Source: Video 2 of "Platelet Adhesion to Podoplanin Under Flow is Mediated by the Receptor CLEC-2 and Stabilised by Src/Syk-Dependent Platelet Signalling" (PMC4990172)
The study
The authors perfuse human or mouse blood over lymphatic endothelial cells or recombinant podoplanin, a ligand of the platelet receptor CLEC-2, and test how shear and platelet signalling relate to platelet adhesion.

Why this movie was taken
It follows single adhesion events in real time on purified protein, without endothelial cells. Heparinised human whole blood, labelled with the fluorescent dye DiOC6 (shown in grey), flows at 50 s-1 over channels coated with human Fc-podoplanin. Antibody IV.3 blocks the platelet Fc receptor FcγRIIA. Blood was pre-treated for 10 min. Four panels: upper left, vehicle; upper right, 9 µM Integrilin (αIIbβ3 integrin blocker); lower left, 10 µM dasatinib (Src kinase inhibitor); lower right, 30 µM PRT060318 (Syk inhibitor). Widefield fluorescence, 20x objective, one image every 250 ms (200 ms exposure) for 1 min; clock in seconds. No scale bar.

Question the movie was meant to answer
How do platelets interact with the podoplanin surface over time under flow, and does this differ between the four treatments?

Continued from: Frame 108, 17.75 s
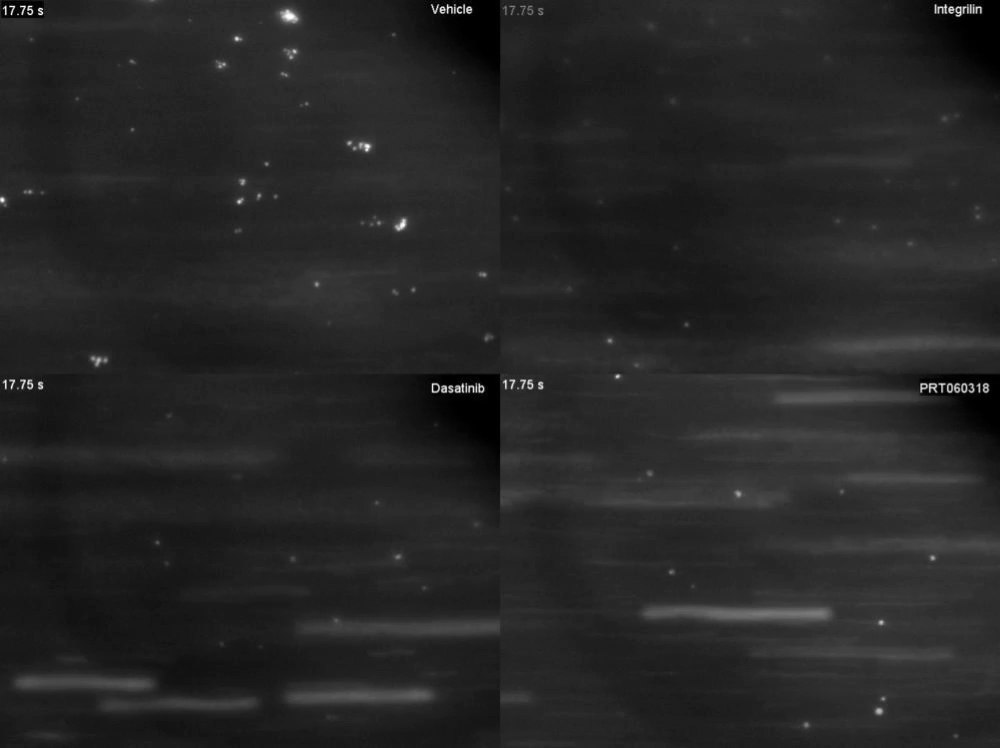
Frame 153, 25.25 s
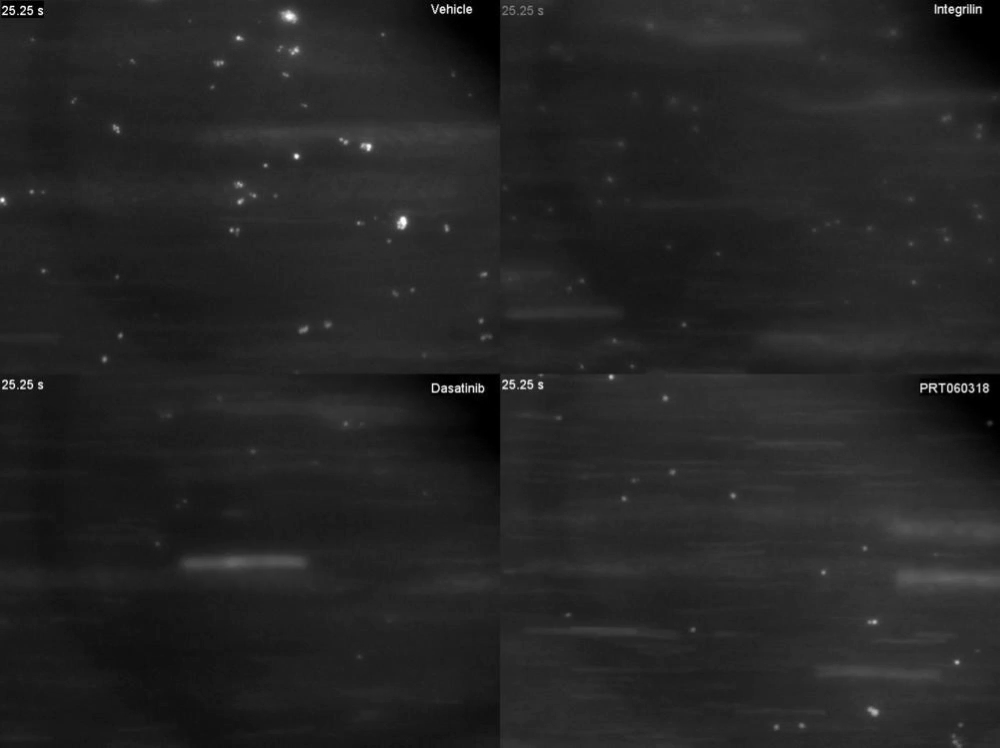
In vehicle blood, platelets keep building and compacting groups on podoplanin, while anchorage stays fallible. The preassembled clump that reshaped earlier is round and brighter by 21.50 s and holds its place. Contacts among its members are probably tightening, perhaps through αIIbβ3, though added platelets could look similar. Its sparse downstream neighbours dwindle instead of joining it. Elsewhere, one single creeps downstream and gains partners to become a small clump. The other clump that had landed ready-made stretches along the flow, then loses all but one member in a single step between 19.00 and 19.25 s.

Integrilin-treated platelets accumulate clearly, from about two dozen to about forty that hold for a second or more, though focus may contribute. They stay dispersed, so αIIbβ3 looks more important for clumping than for capture.

With PRT060318, numbers also rise. One single gains a partner by 18.75 s, and the pair then creeps downstream. A bright body nearby creeps too and now looks like a small clump, so Syk block does not abolish grouping.

With dasatinib, two platelets hold throughout. Neighbours repeatedly gather near one of them and leave, and the brightest platelet goes after 24.25 s, leaving no net gain.

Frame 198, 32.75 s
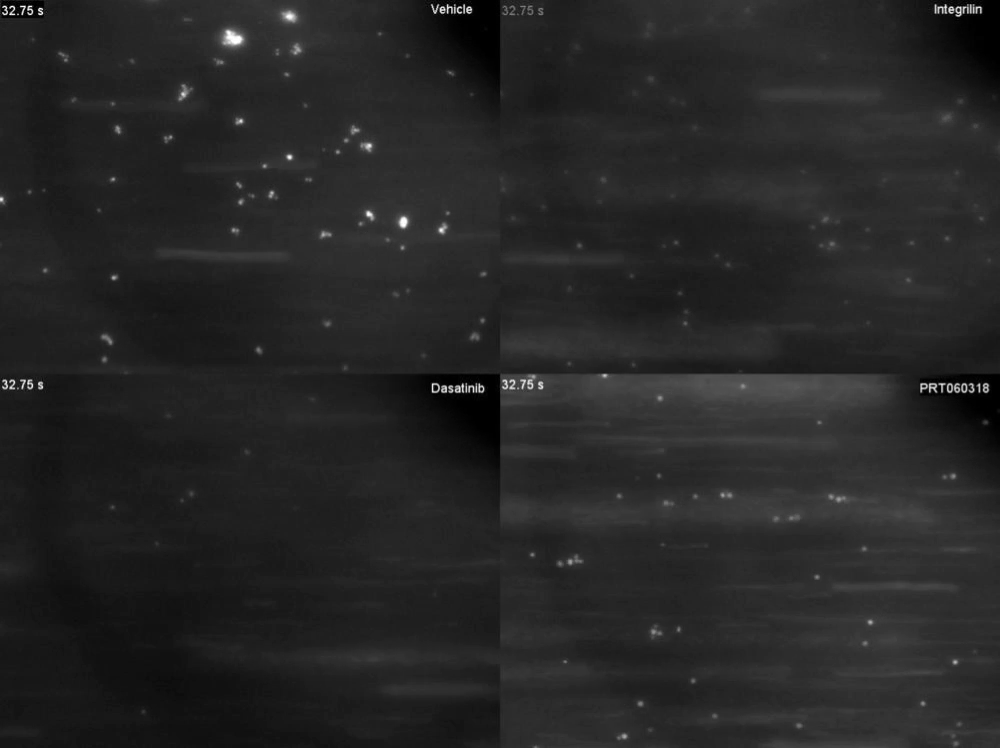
Whole clumps, not just single platelets, are building up the podoplanin-bound layer in vehicle blood. One group lets go at 25.75 s, and by 26.00–26.25 s a similar clump lands far downstream on nearly the same line and holds, so a released clump was probably recaptured. At 31.00 s a large aggregate arrives, tail upstream, on a small group held since about 5 s, and is fixed there by 31.50 s; the original large cluster beside it stays put. Existing small groups may thus act as landing sites. Other small groups also appear.

With PRT060318, platelets accumulate clearly, about doubling, and several now form pairs or short rows along the flow. A multi-platelet clump also lands between 31.25 and 31.50 s, then loses part of itself by 32.25 s. Another row shifts downstream after 32.25 s, and one small clump leaves by 27.75 s. Syk block therefore allows clumps to land and groups to form, but they seem poorly secured.

With dasatinib, at least four singles hold throughout while others exchange around them, without net gain. Integrilin-treated platelets now include a few close neighbours, but no compact, bright aggregates.

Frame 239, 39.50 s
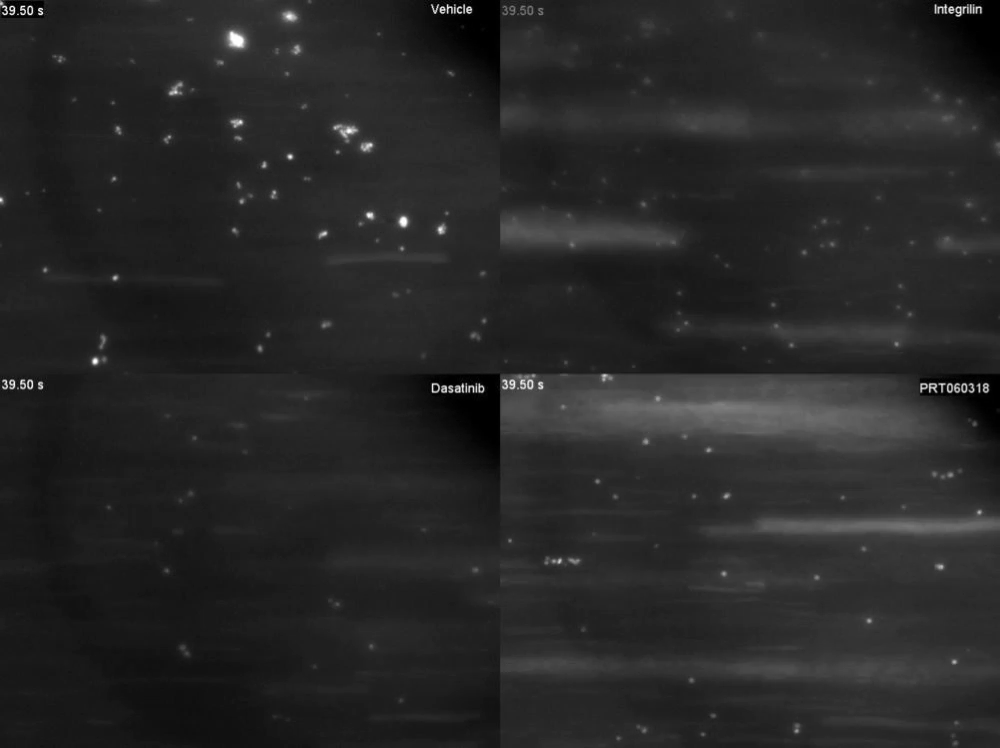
Platelet cohesion and anchorage now separate more clearly by treatment. In vehicle blood, a modest upstream group becomes a large bright one in a single step between 35.75 and 36.00 s and holds to 39.50 s, so a clump was probably delivered to it. The largest cluster stays anchored but becomes rounder, so its platelets may be tightening their contacts. A bright body also lands beside another established group after 38.25 s.

With PRT060318, a loose clump gathers platelets and lengthens along the flow, then is lost whole between 38.00 and 38.25 s. Another row breaks up after 38.25 s, while a third lengthens. Syk block thus permits grouping, but these groups seem poorly secured, weakening my view of steady accumulation.

Integrilin-treated platelets add singles, several holding from about 36.25 s, still without compacting.

With dasatinib, numbers roughly double by about 37.50 s. Nearly all the platelets attached at the start of this interval are still there at its end, and a small group lands between 38.50 and 38.75 s and holds. Src-family block therefore reduces adhesion without preventing holding for seconds.

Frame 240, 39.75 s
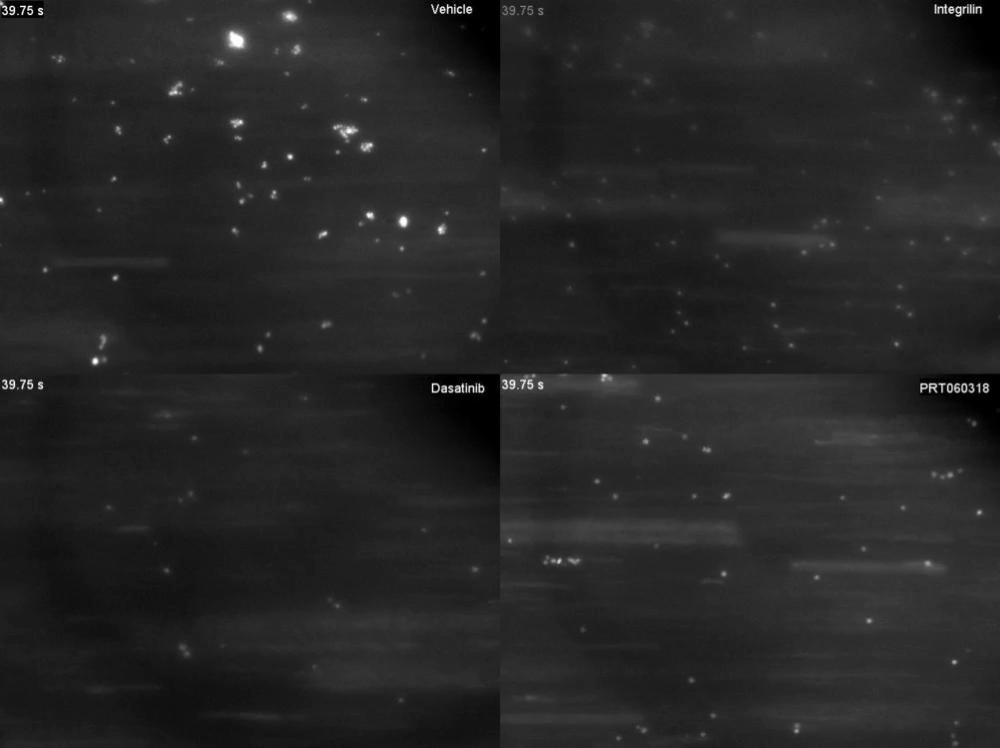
Neighbouring Integrilin-treated platelets behave as independent cells on podoplanin. In a trio, one slips about its own width downstream and re-anchors while the other two stay put. This suggests that their closeness reflects separate CLEC-2 attachments rather than cohesion, as expected with αIIbβ3 blocked. One bright single also lets go, and most others hold.

With PRT060318, one single becomes a pair along the flow axis, so close neighbours still form with Syk blocked. A small group further upstream, toward the inlet side, shifts a width or two downstream as a streaking cell, probably a leukocyte, overlaps its track. The collision may have pushed it, though spontaneous bond failure could look the same. The long row holds.

Dasatinib-treated blood loses at least one single, but most platelets and its small groups persist, so not all of the recent rise is momentary contact. Vehicle aggregates hold, with only a few faint arrivals.

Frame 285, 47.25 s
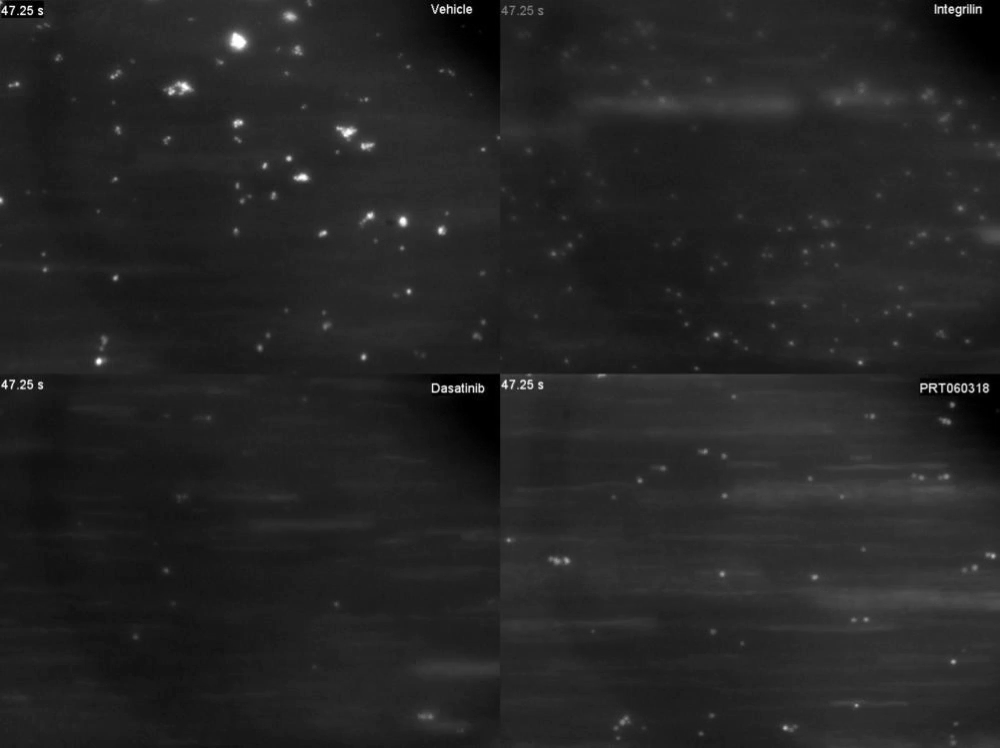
Vehicle platelets keep adding compact aggregates to podoplanin while most older ones stay anchored. A bright clump, absent at 42.50 s, is in place by 42.75 s in the centre and holds to 47.25 s, so it was delivered preassembled. The group just downstream of the largest cluster broadens mainly after 44.75 s, so established groups also still recruit.

With PRT060318, platelets join neighbours but part easily. One lands beside a long-held single by 43.50 s, creeps downstream and is gone by 47.25 s, while its partner stays. Another pair also separates, leaving one member. At 44.50 s a very bright body, perhaps a leukocyte or large aggregate, runs along the long row from its upstream side; at 44.75 s it pauses just beyond the row's downstream end, then moves on. The row has lost its downstream members by then and bunches up, so the passing body probably stripped them.

Integrilin-treated singles accumulate without compacting, to about 120, fitting capture without αIIbβ3-dependent cohesion.

With dasatinib, the small group that landed by 38.75 s is lost whole between 45.50 and 45.75 s, after about 7 s. Another small group lands between 43.25 and 43.50 s and remains, so Src-family block leaves grouping possible, but the doubling at 39.50 s was not sustained.

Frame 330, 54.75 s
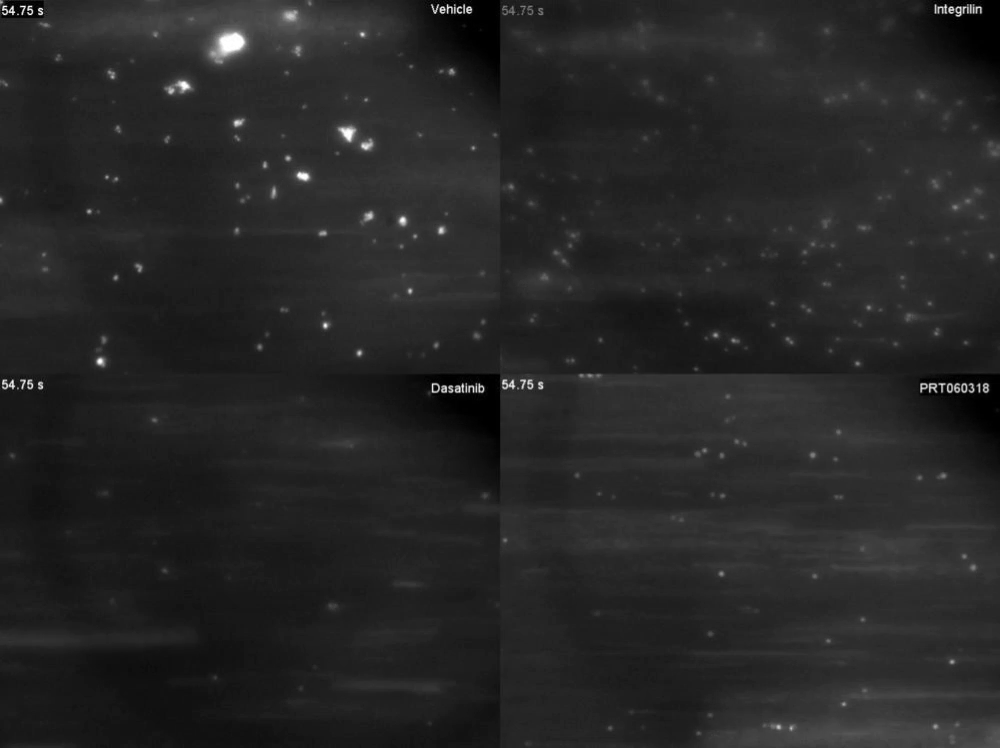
Vehicle platelets are now reinforcing established aggregates on podoplanin. The largest cluster grows by about 40% in one step between 50.00 and 50.25 s, mainly on its downstream side, then carries a dimmer fringe by 53.50 s. A faint streak leads to it from upstream just before, and its upstream edge barely moves, so an incoming clump probably joined it, with αIIbβ3 a likely link. Another aggregate becomes a compact wedge by 52.25 s, suggesting tightening contacts, while most other groups hold.

With PRT060318, a row of platelets slides downstream and bunches into one compact clump by 53.00 s. Almost all of it is gone at 53.25 s, leaving one leading member that goes by 54.75 s. Its members stayed close while they slid, so anchorage to the surface probably failed first. Several singles persist throughout. Another group disappears and a new row forms, so Syk block still permits loose grouping.

Integrilin-treated platelets stay numerous and scattered, without compact aggregates. With dasatinib, the small group that settled by 43.50 s creeps downstream and then leaves whole between 50.50 and 50.75 s, after about 7 s; a few singles hold among sparse, exchanging ones.

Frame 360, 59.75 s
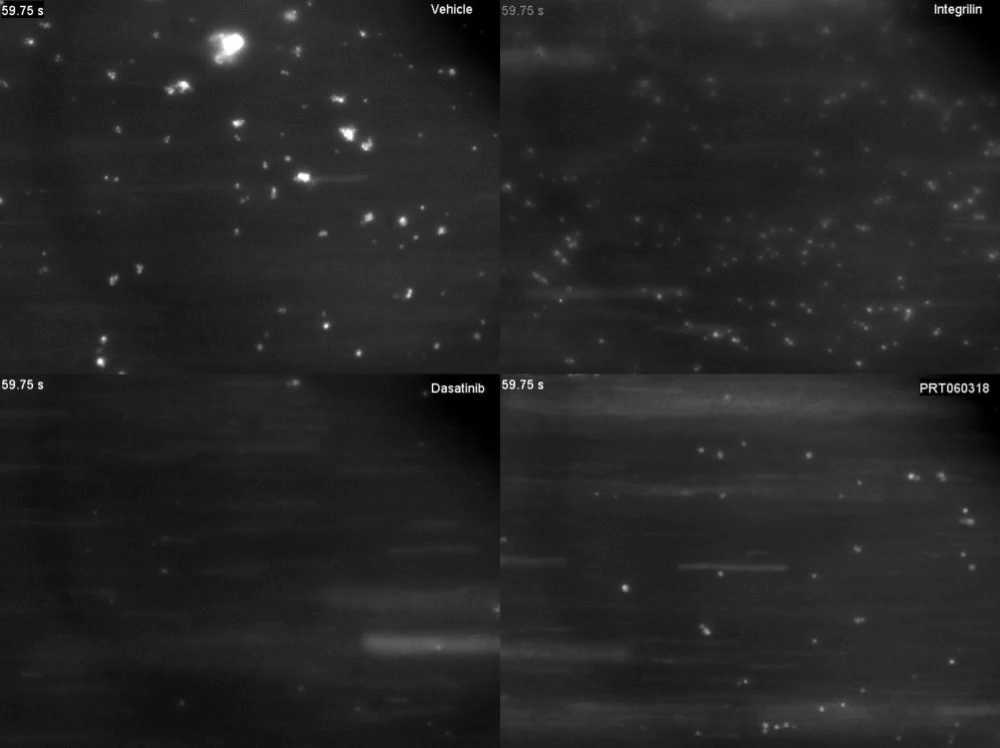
Vehicle platelets still add cohesive material to a well-anchored layer on podoplanin. A compact clump, absent at 56.75 s, lies beside the wedge-shaped aggregate on a neighbouring streamline by 57.00 s and holds, probably delivered preassembled. The largest cluster keeps its place while its dim fringe broadens on the downstream side, from recruitment or from loosely held members shifting there. A single near the outer edge also gains a neighbour and keeps it.

With PRT060318, a platelet lands by 55.50 s, holds, and has partners by 58.00 s. The group then slips downstream and is gone by 59.00 s. Gathering neighbours therefore did not secure it, perhaps because drag rose faster than the number of bonds to the surface. Another single gains a lasting partner, and several singles hold throughout.

Integrilin-treated platelets remain numerous, mostly static and dispersed. With dasatinib, a few platelets persist but most neighbours turn over. Across the minute, capture survives each block, but holding does not fare equally: kinase-blocked platelets and groups leave sooner than vehicle or Integrilin-treated ones, and compact, anchored aggregates are prominent only in vehicle. One field per treatment cannot give reliable rates.

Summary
Flowing platelets are caught by podoplanin, presumably through CLEC-2. From other work, Src-family kinases and Syk then signal to αIIbβ3, which can link platelets together. In vehicle blood, small groups already sit on the protein at 0.00 s. They recruit singles and also receive whole clumps, which stop on the surface within one or two image intervals (14.75, 17.25, 31.00, 36.00, 42.75 and 50.25 s). By 39.50–59.75 s compact aggregates dominate. The biggest final one began as a small group held since about 5 s and grew mainly when large clumps landed on it at 31.00 and 50.25 s; the original large cluster ends at roughly half its starting area. Attachment is reversible: platelets and groups creep downstream, re-anchor or leave.

Counting objects that hold for about a second or more, vehicle rises from about 20 to 90, many of them clumps. Integrilin rises from about 10 to 150, almost all dim and dispersed. PRT060318 rises from none, partly hidden by early poor focus, to about 50 by 37.50 s, then levels off, with loose pairs and rows that often leave. Dasatinib stays sparse, peaks near 20 at 39.50 s, then falls back.

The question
Partly answered. Platelets attach singly or as clumps, and then hold, slip or leave; how long they hold differs by treatment. Of platelets or groups already held for about a second, 84–91% were still at or just downstream of the same site 9.5 s later in vehicle and 73–81% with Integrilin, but only about 55% with PRT060318 and 36–39% with dasatinib. Kinase block therefore leaves capture possible but shortens adhesion; αIIbβ3 block largely spares adhesion and removes compact clumping (39.50, 59.75 s). Because blocking αIIbβ3 does not copy the kinase inhibitors, signalling probably stabilises attachment by another route as well. In mouse blood over lymphatic endothelial cells, Src-family and Syk inhibitors also reduced adhesion with αIIbβ3 blocked, and kinase activity promoted clustering of CLEC-2 with podoplanin (PMC4276840). On this coated protein, clustering of CLEC-2 in the platelet is a plausible guess. The companion movie over lymphatic endothelial cells likewise shows large aggregates in vehicle and many dispersed platelets with Integrilin. One field per treatment, uneven focus, unequal starting adhesion, and no podoplanin-free or CLEC-2-blocked control leave rates and receptor dependence unproven.

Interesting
1. Integrilin-treated platelets end with more separate attachments than vehicle, rising most after 39.50 s, and hold almost as long. Blocking cohesion may leave more platelets free to bind podoplanin individually, or vehicle clumps may hide similar totals. The dispersed rise is clear, though improving focus adds to it; the cause is uncertain. Count platelets by confocal imaging and calibrated fluorescence across replicate fields.

2. Whole clumps land in every treatment except Integrilin, but their fate differs. Most vehicle clumps that land after 30 s hold to the end, although some early ones leave (10.25, 19.25 s). With dasatinib, two small groups that landed at 38.75 and 43.50 s each held about 7 s and then left whole. A PRT060318 clump landed at 31.50 s and soon lost part of itself. In vehicle, a clump twice left its site just before a similar one landed downstream on nearly the same line (3.00 and 26.00 s), so release and recapture within the channel is likely, though not proven. Image from inlet to outlet, or perfuse differently labelled platelets in sequence: mixed clumps would favour assembly in the channel.

3. Syk-blocked platelets form flow-aligned rows that slide, bunch and leave; one was compact at 53.00 s and almost gone at 53.25 s. Their anchorage may fail before their contacts do, perhaps through residual αIIbβ3 activity, or attached cells might slow followers hydrodynamically. The rows are clear; the mechanism is a guess. Combine PRT060318 with Integrilin, confirm Syk block by phosphorylation assays, and vary shear.

